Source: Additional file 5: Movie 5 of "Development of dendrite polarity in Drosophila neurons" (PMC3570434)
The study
The authors image dendritic arborization neurons, sensory neurons lying just under the body surface, in living Drosophila embryos and larvae. They ask how microtubules are oriented in dendrites at successive stages of development, and where dendritic and axonal markers are found.

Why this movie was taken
It is the stage 5 (late embryo, complex branched dendrites) example in a series of movies covering dendrite development. EB1-GFP, shown in grey, is expressed in all neurons with elav-Gal4; it labels the tips of growing microtubules as moving spots (comets), whose direction of travel reports microtubule polarity. The embryo carries the temperature-sensitive paralytic mutation shi-ts1 and was warmed with an objective heater set to 36°C to reduce movement; immobilization was incomplete, and muscle contractions cause ripples. The central bright cells are ciliated sensory neurons without branched dendrites. Stars added by the authors mark example comets in dendritic arborization neuron dendrites. Single confocal panel, 173 frames, printed clock 0 to 292 s (about 1.7 s per frame). No scale bar is given.

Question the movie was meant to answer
In which direction or directions, relative to the cell body, do EB1-GFP comets move in dendrites at this stage?

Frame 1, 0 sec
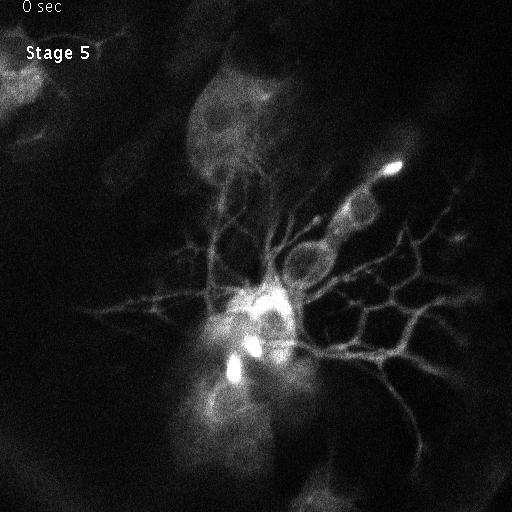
A cluster of sensory neurons beneath the embryo's body wall has already built complex dendrites, and the experiment asks how the microtubules inside them are oriented. EB1 binds the freshly polymerized, GTP-rich end of a growing microtubule and lets go as the lattice behind it ages, so each EB1-GFP comet tracks a plus end. A comet moving away from the cell body reports a plus-end-out microtubule, and one moving toward it reports minus-end-out. Orientation matters because dynein and most kinesins read it to sort cargo; in mature Drosophila dendrites, other work finds mostly minus-end-out microtubules, whereas axons are plus-end-out.

Here the dendritic arborization neurons extend long, forked dendrites on both sides of the cluster, some seeming to meet in polygons, though crossing branches could look the same. Unbound EB1-GFP fills cytoplasm and branches and leaves the nuclei darker, so the arbor is visible even between comets. The unbranched ciliated neurons are brightest, and their intense spots probably mark microtubule-rich dendrite tips near the cilium. Heating shi-ts1 embryos disables dynamin, blocking synaptic vesicle recycling and so movement, although muscles still twitch. Small brighter patches along dendrites may be comets, but a single frame cannot establish growth or direction.

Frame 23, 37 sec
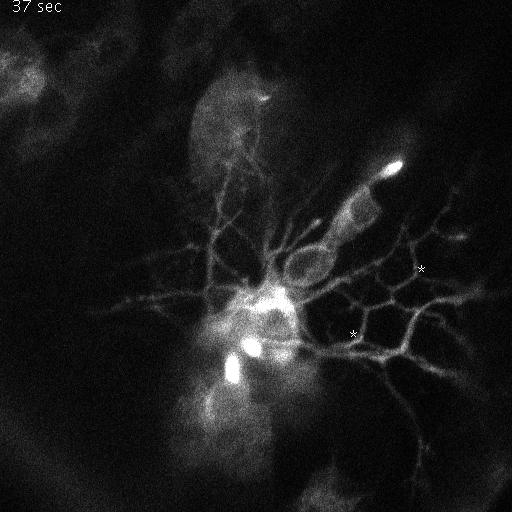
The dendrites are still polymerizing microtubules after their branches have formed, and their comets grow in opposite directions in different branches. One, marked by the authors from about 29 s, runs outward along the thick dendrite from the cell bodies and by 37 s is turning into a side branch, which reports a plus-end-out microtubule. The other, marked at 20 s and again from 27 s, advances steadily down a more distal branch toward a junction nearer the cluster. If that branch belongs to the same arbor and runs back to the cell body this way, it reports a minus-end-out microtubule, but the polygonal network makes its parentage uncertain.

An unmarked patch gives clearer evidence. From 0 to about 22 s it moves up the long descending dendrite, which has a free far end, toward the thick dendrite, so that microtubule is minus-end-out. Fainter patches also move toward the cluster in the arbor opposite and in the upper trunk.

The arbor therefore has mixed polarity overall. In class I neurons, other work finds about 40% outward comets during dendrite outgrowth and about 20% during early branching (PMC8496546), so a mixture fits an arbor still maturing. The main branches stay put, so this growth renews microtubules inside existing dendrites. Fine distal branches come and go, more likely from focus shifts than from extension.

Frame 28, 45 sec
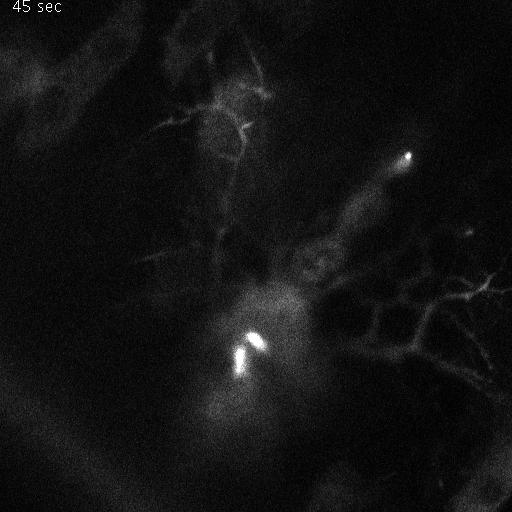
A muscle contraction has probably carried the sensory cluster out of the focal plane, and most of the change comes between 42 and 44 s. The cell bodies and proximal dendrites blur together while distal branches on both sides sharpen, including a forked dendrite above the cluster that was barely visible before. Branches do not grow that far in under two seconds, so the arbor must span several depths; its outer parts probably lie closer to the epidermis than the somata. This supports the earlier reading that fine branches come and go with focus.

Until 42 s the two marked comets shift only slightly, the distal one still edging toward the branch junction, so they weakly support opposite directions of growth. Their marks then vanish along with the focus, which says nothing about whether those microtubules stopped growing or underwent catastrophe. The persistent twitching shows that the shi-ts1 block has not fully silenced the muscles.

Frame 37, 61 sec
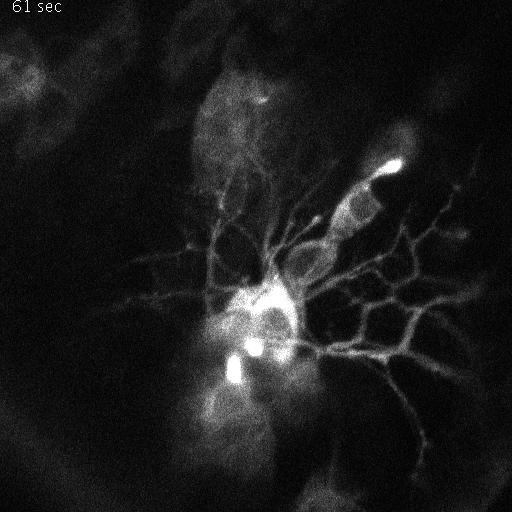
The muscles have moved the sensory cluster back into the focal plane, probably as a contraction relaxed. The distal arbor stays in focus until 54 s, the somata and proximal dendrites partly return at 56 s, slip away at 57 s, and are sharp by 61 s. The same dendritic polygons reappear with their junctions intact, while the forked dendrite above the cluster blurs again. That reversal confirms a focus shift rather than branch growth and retraction.

Microtubule growth continues through the disturbance. The outward comet that had entered the side branch stays faintly visible at the shallower level and nears the branch's far corner by 61 s, still plus-end-out if the thick dendrite is the parent. Another patch appears to run outward until about 59 s along a dendrite that leaves the polygons toward the periphery, where the direction does not depend on a closed loop.

The sharper view lets the thick dendrite be followed back to the somata, though individual loops still have uncertain parentage. In the ciliated neuron, the bright EB1-GFP tip joins its soma through a short, unbranched dendrite. Its outermost spot was sharp in the shallower plane, so this dendrite probably reaches toward the epidermis.

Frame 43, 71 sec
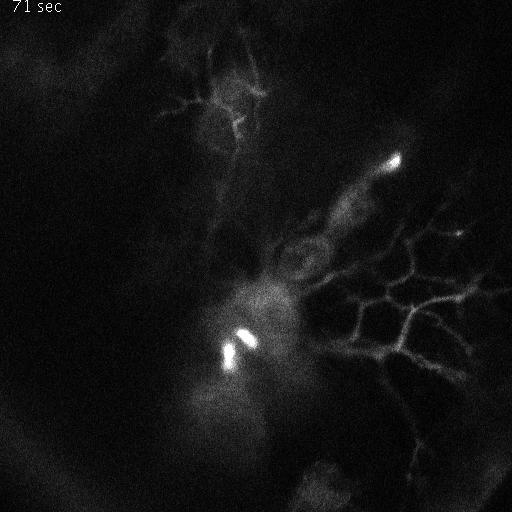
The cluster stays almost still for about eight seconds, then is abruptly displaced again, probably by another muscle contraction. From 61 to 69 s the somata, proximal dendrites and polygons hold their shape, so no branch visibly extends or retracts. A swelling at the end of a short dendrite beside the ciliated neuron also stays put, so it is more likely a varicosity or blunt tip than an advancing EB1 comet. In the long descending dendrite, by contrast, a small EB1-GFP patch begins to shift toward the thick dendrite from about 61 s. It is probably a comet on another minus-end-out microtubule, like the one seen there at the start.

Between 69 and 71 s the somata blur and the forked dendrite above the cluster sharpens, as in the earlier shift to what is probably a shallower plane. The two intense spots near the somata now resolve into short rods while the cell bodies around them fade. They therefore lie at a different depth from those somata, which supports their being ciliated dendrite tips, packed with microtubules and probably reaching toward the epidermis.

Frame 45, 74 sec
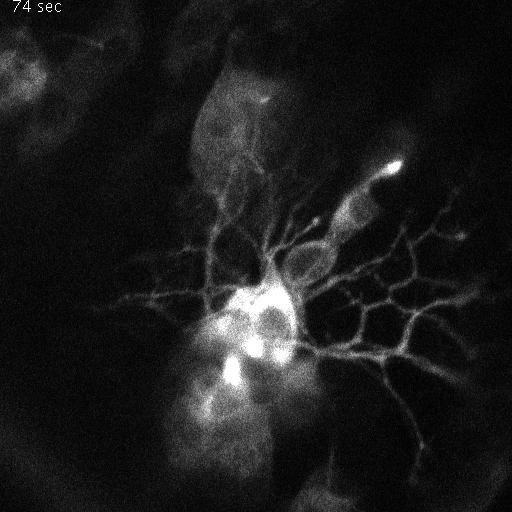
The muscles have let the sensory cluster slip back to its deeper focal position within about three seconds, probably as the contraction relaxed. Somata and proximal dendrites return by 73 s. The dendrites on the side opposite the polygons stay faint until 74 s, so that part of the arbor probably lies deeper. The polygons remain visible throughout with their junctions unchanged. As the nuclei and surrounding cytoplasm sharpen, the two intense rods broaden and blur, further supporting a shallower position for these probable ciliated tips.

One bright soma now appears to taper into a stalk that splits into several branches, including the short dendrite with the stationary swelling, so this is probably a dendritic arborization neuron overlapping the ciliated cells. The thick dendrite feeding the polygons partly resolves into two strands, perhaps neighbouring branches or two neurites running together, so comets there need assigning to a strand. No comet can be followed through the shift, leaving microtubule polarity unresolved.

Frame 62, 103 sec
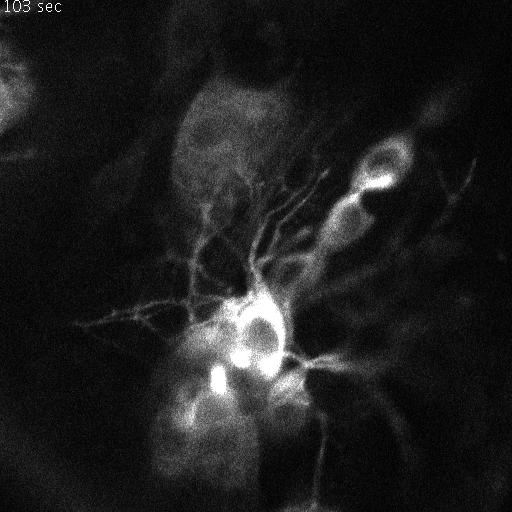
The microtubules go on growing inward in the long descending dendrite, where a comet advances toward the thick dendrite from about 87 s, reporting a minus-end-out microtubule. A second patch creeps toward the cluster in the arbor opposite from about 75 s. Neither dendrite changes length visibly.

Meanwhile the muscles displace the sensory cluster twice, bringing a deeper level into focus. A shift at 85 s eases over roughly ten seconds, and a larger one follows between about 100 and 103 s. By 103 s the polygons have faded to their proximal stem, while the main soma and the arbor opposite stay sharp, supporting a shallower position for the polygons. Two long, thin dendrites from the soma's stalk sharpen at 85 s, fade, then return, so they were already built rather than newly grown. The short dendrite's swelling remains in place, again unlike an advancing comet.

A further soma emerges beside the bright EB1-GFP tip, already hinted at 85 s. The tip overlaps it, but a narrow neck still joins the tip to the inner ciliated neuron, so the tip is more likely that neuron's dendrite passing over the outer cell.

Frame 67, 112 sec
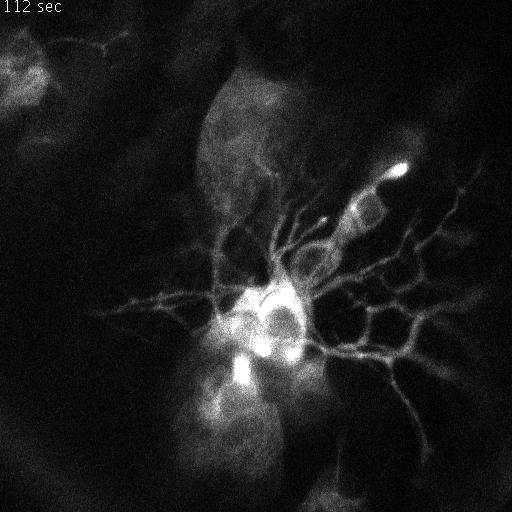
The muscles probably relax in two phases: a fast rebound that carries the sensory cluster past its usual focal position, then a slower settling. Between 103 and 105 s the polygons return with their junctions intact while the main soma blurs. From 107 to 112 s that soma sharpens and the stalk's thin dendrites gradually reappear, while some distal branches soften. The polygons were therefore never lost, and their disappearance and return add to the evidence that they lie shallower than the main soma.

The outermost soma drops out of focus, leaving the bright EB1-GFP tip joined by a tapered process to the next neuron inward. This supports its being that neuron's ciliated dendrite, overlapping the outer soma.

The stalk's short dendrite keeps its terminal swelling, with no clear extension. When the descending dendrite returns to focus, its comet lies closer to the thick dendrite than before the twitch, and a patch in the arbor opposite is still moving toward the cluster. Polymerization therefore continued through the displacement, in the minus-end-out direction in both dendrites.

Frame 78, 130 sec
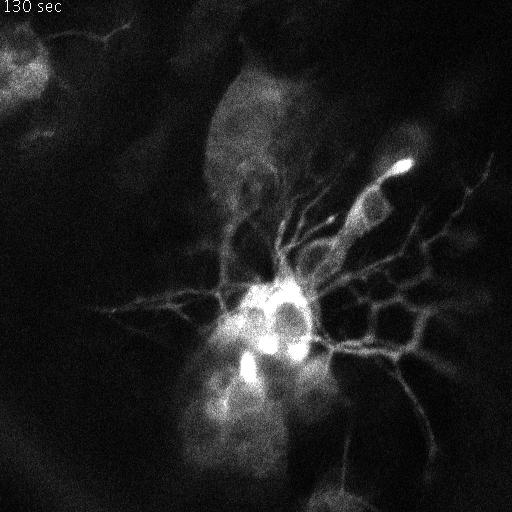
The microtubules grow toward the cluster one after another in the long descending dendrite: the first comet approaches the thick dendrite until about 126 s, and a second, brighter one follows from about 121 s. Two in succession suggest that minus-end-out microtubules predominate in this dendrite, although two comets cannot exclude others of opposite orientation.

The sensory cluster settles slowly without an abrupt twitch, probably through continued muscle relaxation, though slow focus drift would look similar. The polygons soften slightly while the main soma's nucleus stays sharp and a neighbouring soma's nucleus becomes clearer. A dim, ring-like cell profile with a dark centre, probably a nucleus, sharpens from about 119 s above the cluster. The dendrite trunk that rises past it is softer now but was earlier seen continuing beyond it, so the trunk more likely belongs to the arbor overlapping this cell. A slightly deeper level is therefore probably coming into view.

The bright EB1-GFP tip stays joined by a narrow neck to the inner ciliated neuron even as the outer soma faintly returns beside it. Branch junctions and the short dendrite's swelling persist, so these microtubules grow inside an arbor with no clear remodelling over 18 seconds.

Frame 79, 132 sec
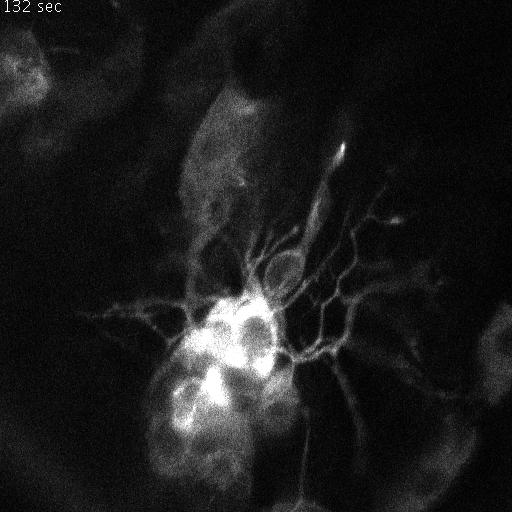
A stronger muscle contraction has probably shortened the body wall here, deforming the arbor within the plane as well as shifting its depth. In under two seconds the somata move toward the neighbouring cell group, which stays nearly still, while the polygon-bearing dendrites follow even further. Their loops become narrower, but the main stem and junctions remain recognizable. The arbor opposite keeps nearly its former span, so the strain is uneven. The bright-tipped ciliated dendrite swings steeper, and its tip moves farther from the main soma, consistent with stretch across the axis of shortening, though tilt could contribute. A cell beyond the polygons also comes into view.

The dendrites therefore bend and fold passively without visible breakage. The inner ciliated soma loses its visible nucleus and appears as a narrow spindle between the bright tip and the next soma. It is probably squeezed or tilted by the same strain, and the tip remains in line with it.

A bright spot near a distal branch end could be a comet or a newly focused swelling. Comets must be judged relative to their own branches, and this interval adds no polarity evidence.

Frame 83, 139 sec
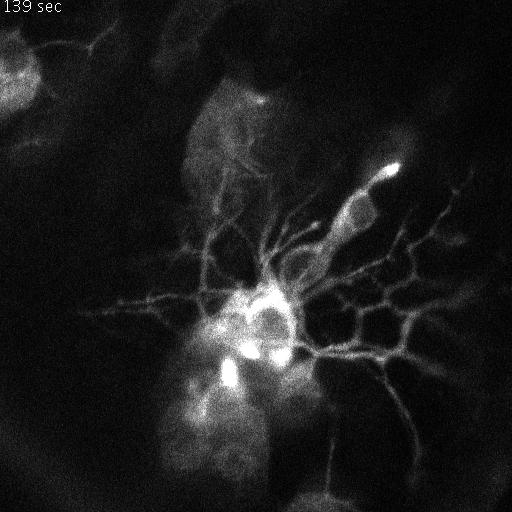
The muscles relax and release the sensory cluster, and its dendrites spring back elastically. Most of the recovery comes by 134 s, when the polygons widen again with their stem and junctions intact; slower settling follows to 139 s. The arbor therefore survives strong bending without visible breakage, probably because its neurites and their attachments are flexible. The stem again resolves into two strands, so comets there still need assigning to one of them.

The ciliated neuron also tilts back, and its rounded soma and nucleus return below the bright EB1-GFP tip, joined to it by a narrow neck, with only a faint haze where the outer soma lay.

The spot near the distal branch end leaves only a blurred patch at about the same place on its branch, so it is more likely a swelling than a comet. In the descending dendrite, the comet seen before the contraction reappears by about 138 s slightly nearer the thick dendrite. This microtubule apparently kept growing inward through the bend, which suggests that brief strain of this size does not stop polymerization.

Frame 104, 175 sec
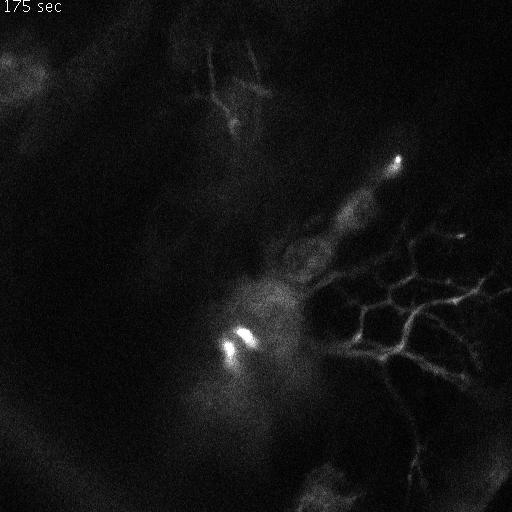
The microtubules grow visibly in several branches while the muscles leave the cluster nearly undisturbed. From about 149 to 165 s an unmarked comet runs down the same distal branch as the comet marked earlier and reaches the same junction, probably minus-end-out again. Another runs outward along the thick dendrite from about 148 s to the foot of the side branch, retracing the first outward comet. From about 139 s a fainter patch moves outward along a polygon wall, approaching that distal junction from the opposite side. In the descending dendrite the inward comet continues until about 151 s. Opposed growth therefore recurs across the network, with repeated comets in each branch keeping one direction.

The cluster shifts slightly toward a shallower level by 156 s, then abruptly between 173 and 175 s, probably by another contraction. The main somata and opposite arbor fade while distal polygon branches and the forked dendrite above the cluster sharpen, and the two rods sharpen too, strengthening their reading as ciliated tips.

Before the large shift, a thin neurite crosses the main soma and appears to join the polygon stem. The stem may therefore carry another neuron's process, making inward and outward less secure in the branches it feeds. The distal branch-end spot stays in place from 156 s, supporting a swelling.

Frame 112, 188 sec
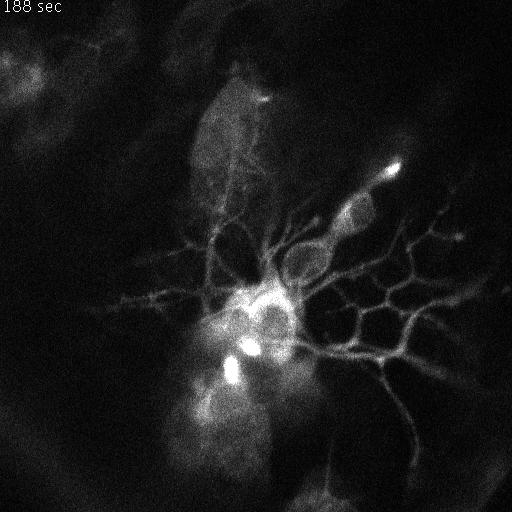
The muscles probably twitch twice here, so the sensory cluster rebounds by 176 s, is displaced again by 180 s, then recovers quickly by 183 s and settles until 188 s. The 180 s shift reaches the shallowest level yet: somata and proximal polygons fade, while distal polygon branches and the forked dendrite above the cluster persist. The arbor therefore probably slopes outward toward the epidermis. At intermediate depths, the forked dendrite's trunk lines up with the long dendrite rising from the main cluster, confirming that it passes across the dim oval cell.

One comet can still be followed. Before the twitches it had reached the foot of the side branch, and by about 182 s it lies part-way along that branch. It has moved relative to the branch rather than with the tissue, so this microtubule kept growing outward. A new bright patch also appears near the outer end of the distal branch as focus returns at 183 s, though it has not yet clearly moved.

By 188 s the bright tip's narrow neck again meets the inner ciliated soma, and the thin neurite crossing the main soma again reaches the polygon stem. Junctions and swellings are preserved.

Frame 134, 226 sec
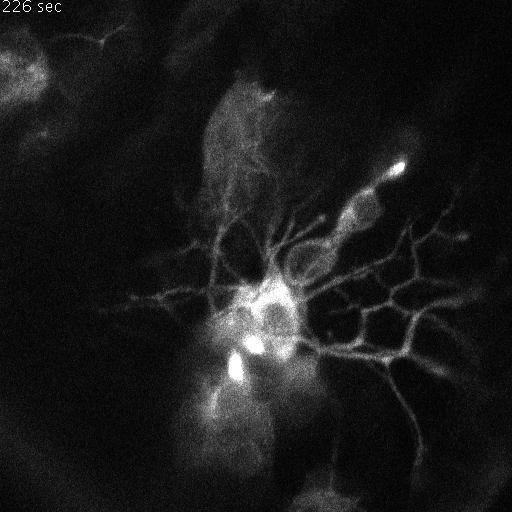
The microtubules are growing in several dendrites at once while the muscles are quiet. The clearest comet, marked by the authors from 198 to 214 s, moves along the distal branch toward the junction with the polygons, by roughly a third of a soma width. It is visible before the mark appears, and it rests at the junction until about 219 s. The branch barely shifts meanwhile, so tissue movement does not explain the advance. If the branch arises from the polygon stem, the microtubule is minus-end-out, like the earlier comets in this same branch. The upper dendrite's tip reaches close to the branch's outer end; if that were the true parent, the direction would reverse.

From about 194 s another comet runs outward through the thick dendrite and side branch, reaching the far corner by 226 s. A third moves outward until about 214 s along a short peripheral branch beyond the polygons, which gives plus-end-out evidence outside the closed loops. In the upper trunk and the arbor opposite, patches move toward the cluster.

The same branches thus repeat the directions seen earlier, supporting mixed polarity across the arbor but a consistent local orientation. The junctions and terminal swellings hold, so polymerization continues without visible branch remodelling.

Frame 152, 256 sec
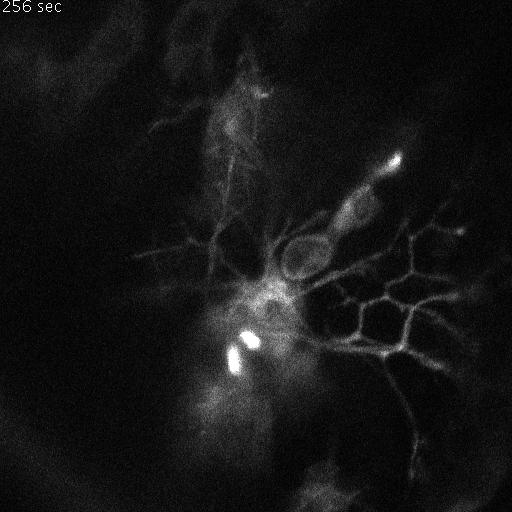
The microtubules still grow toward the cluster in the upper trunk, where two EB1-GFP patches descend one behind the other, the nearer one moving steadily to 256 s and the farther one until about 246 s. The trunk forks at its far end, so its base most likely leads to the cluster and these microtubules are minus-end-out. A weaker inward patch in the descending dendrite lasts until about 234 s.

The muscles leave the cluster almost undisturbed until about 253 s, apart from a slight shift at 246 s that reverses. By 256 s a probable contraction has brought a shallower level into focus. The main soma and opposite proximal dendrites fade, the two rods sharpen, and distal polygon branches persist, as in earlier shifts. The innermost neuron of the ciliated row keeps a crisp nucleus, so it probably lies shallower than the main soma.

The thin neurite leading to the polygon stem remains faintly visible as that soma dims, suggesting that it passes over the soma rather than arising from it. The stem's cell of origin, and therefore comet direction there, remains uncertain. The upper dendrite's tip softens while the branch that carried the last marked comet stays sharp, modestly favouring a crossing over continuity. Junctions persist.

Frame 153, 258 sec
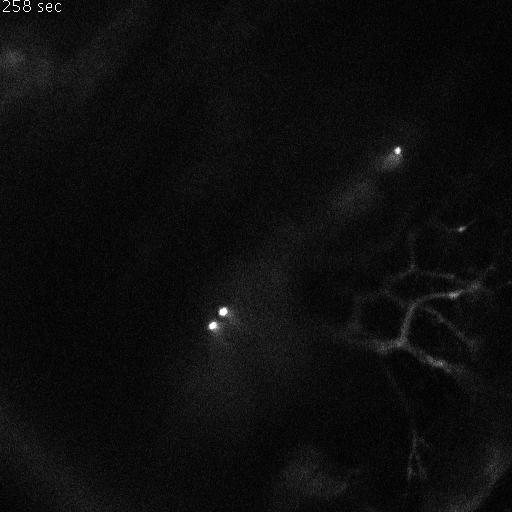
The probable muscle contraction continues to displace the sensory cluster, taking the focus to the shallowest level so far in under two seconds. Every soma and proximal dendrite disappears, while the distal polygon branches stay sharp and nearly in place. These branches are therefore among the most superficial parts of the arbor. The forked dendrite above the cluster also vanishes, so it lies deeper than they do, unless the tissue has tilted.

The two ciliated rods shrink to compact points that lie closer together and away from the polygons, and the third ciliated tip narrows to a point. Because the polygons barely move, these are probably optical sections nearer the ends of slanting, converging dendrites, although local deformation could contribute.

A fine process now continues past the bright spot I placed at a branch end, so that spot is probably a varicosity along the branch. The long dendrite's terminal twigs resolve too, more likely by focus than growth. Bright patches on distal branches could be comets, but their direction cannot be read.

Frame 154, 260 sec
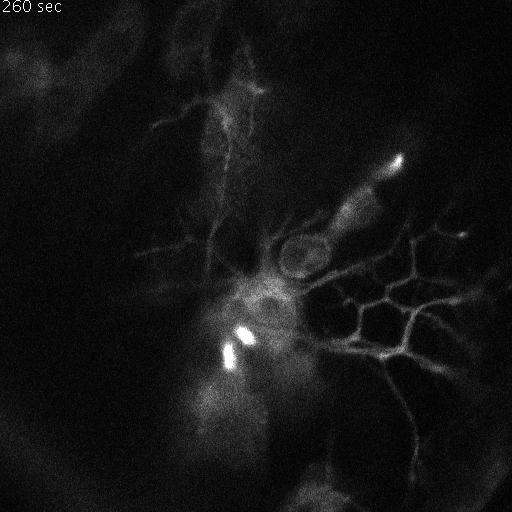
The muscles partly release the sensory cluster, and most of it springs back toward its usual depth within about two seconds. The somata and forked upper dendrite return while the polygons keep their junctions, so the extreme displacement caused no visible breakage. The main soma is still hazy, so the recovery is incomplete.

The two ciliated tips lengthen from points into rods and move apart, and the third stretches back toward its soma. This reversal supports slanting dendrites that converge near their ends.

The branch that carried the last marked comet now appears to continue outward into the fine process bearing the varicosity, while the upper dendrite's tip passes close by and turns away. That further favours a crossing or near approach over continuity, and so an inward-growing, minus-end-out microtubule, although the polygon stem's cell of origin remains unresolved. The varicosity keeps its place relative to the junctions, and no comet can be followed, so there is no new direct polarity evidence.

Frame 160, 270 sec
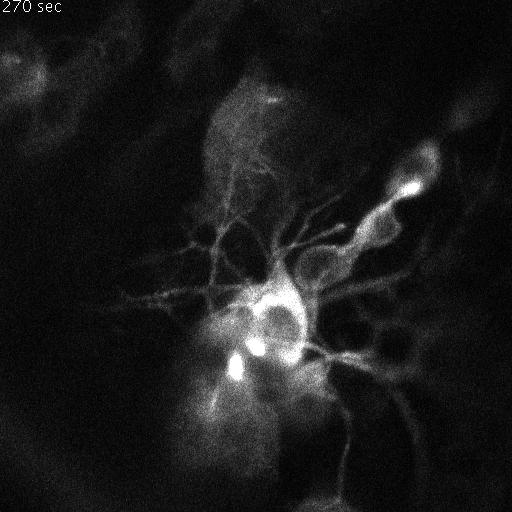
The sensory cluster first finishes its slow rebound, then a probable muscle twitch shifts it to a deeper focal level within two seconds. From 260 to 268 s the main soma's cytoplasm gradually brightens around its nucleus while the polygons stay intact. By 270 s the polygons fade to their proximal stem, the outer ciliated soma reappears and the main soma sharpens, much as at 103 s.

Until 268 s the thin neurite still crosses the main soma to the stem. At 270 s that crossing is lost, but a strand at the stem's base meets the soma's lower edge. I favoured passage over the soma at 256 s; the stem may instead bundle that neurite with a deeper process from the main neuron, though contact does not prove origin.

The bright tip's neck clearly joins the neuron just inward, despite overlapping the outer soma. A long process from a deeper soma also comes into view, too quickly to be new growth. In the upper trunk, the nearer inward patch reaches the base by about 267 s, adding to the minus-end-out evidence there; I can follow no new comet after the twitch.

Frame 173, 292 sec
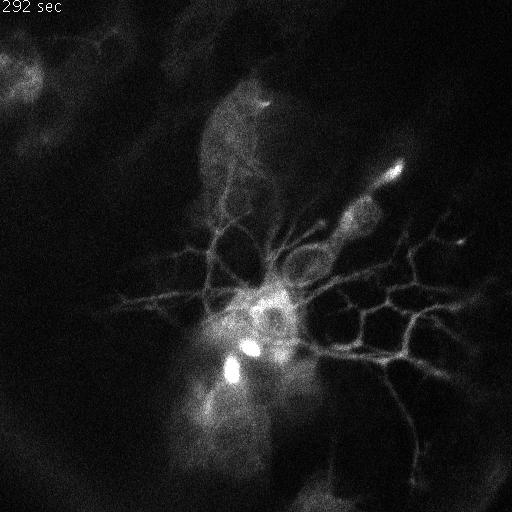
The muscles release the sensory cluster quickly, and it then settles slowly, probably as contraction fades, though focus drift could add to this. By 273 s the polygons are back with their junctions intact, and the outer ciliated soma and the long process of the deeper soma have largely gone. Over the next 19 s the main soma's cytoplasm dims and its nuclear outline softens while the polygons stay sharp, so focus moves slightly shallower.

As the soma fades, the thin neurite crossing it toward the polygon stem becomes clear from 277 s. This again favours passage over the soma, although the stem's second strand could still come from the main neuron.

The short dendrite's swelling persists, and the bright spot on a distal twig holds its place from 277 s. It is the same spot that a fine process was seen to continue past, so it is probably a varicosity. I can follow no new comet confidently here. The movie's evidence is mixed across the arbor: repeated inward comets in the distal branch, descending dendrite, upper trunk and opposite arbor, and repeated outward comets in the thick dendrite with its side branch, together with outward ones in peripheral branches. Focus losses still prevent a reliable proportion.

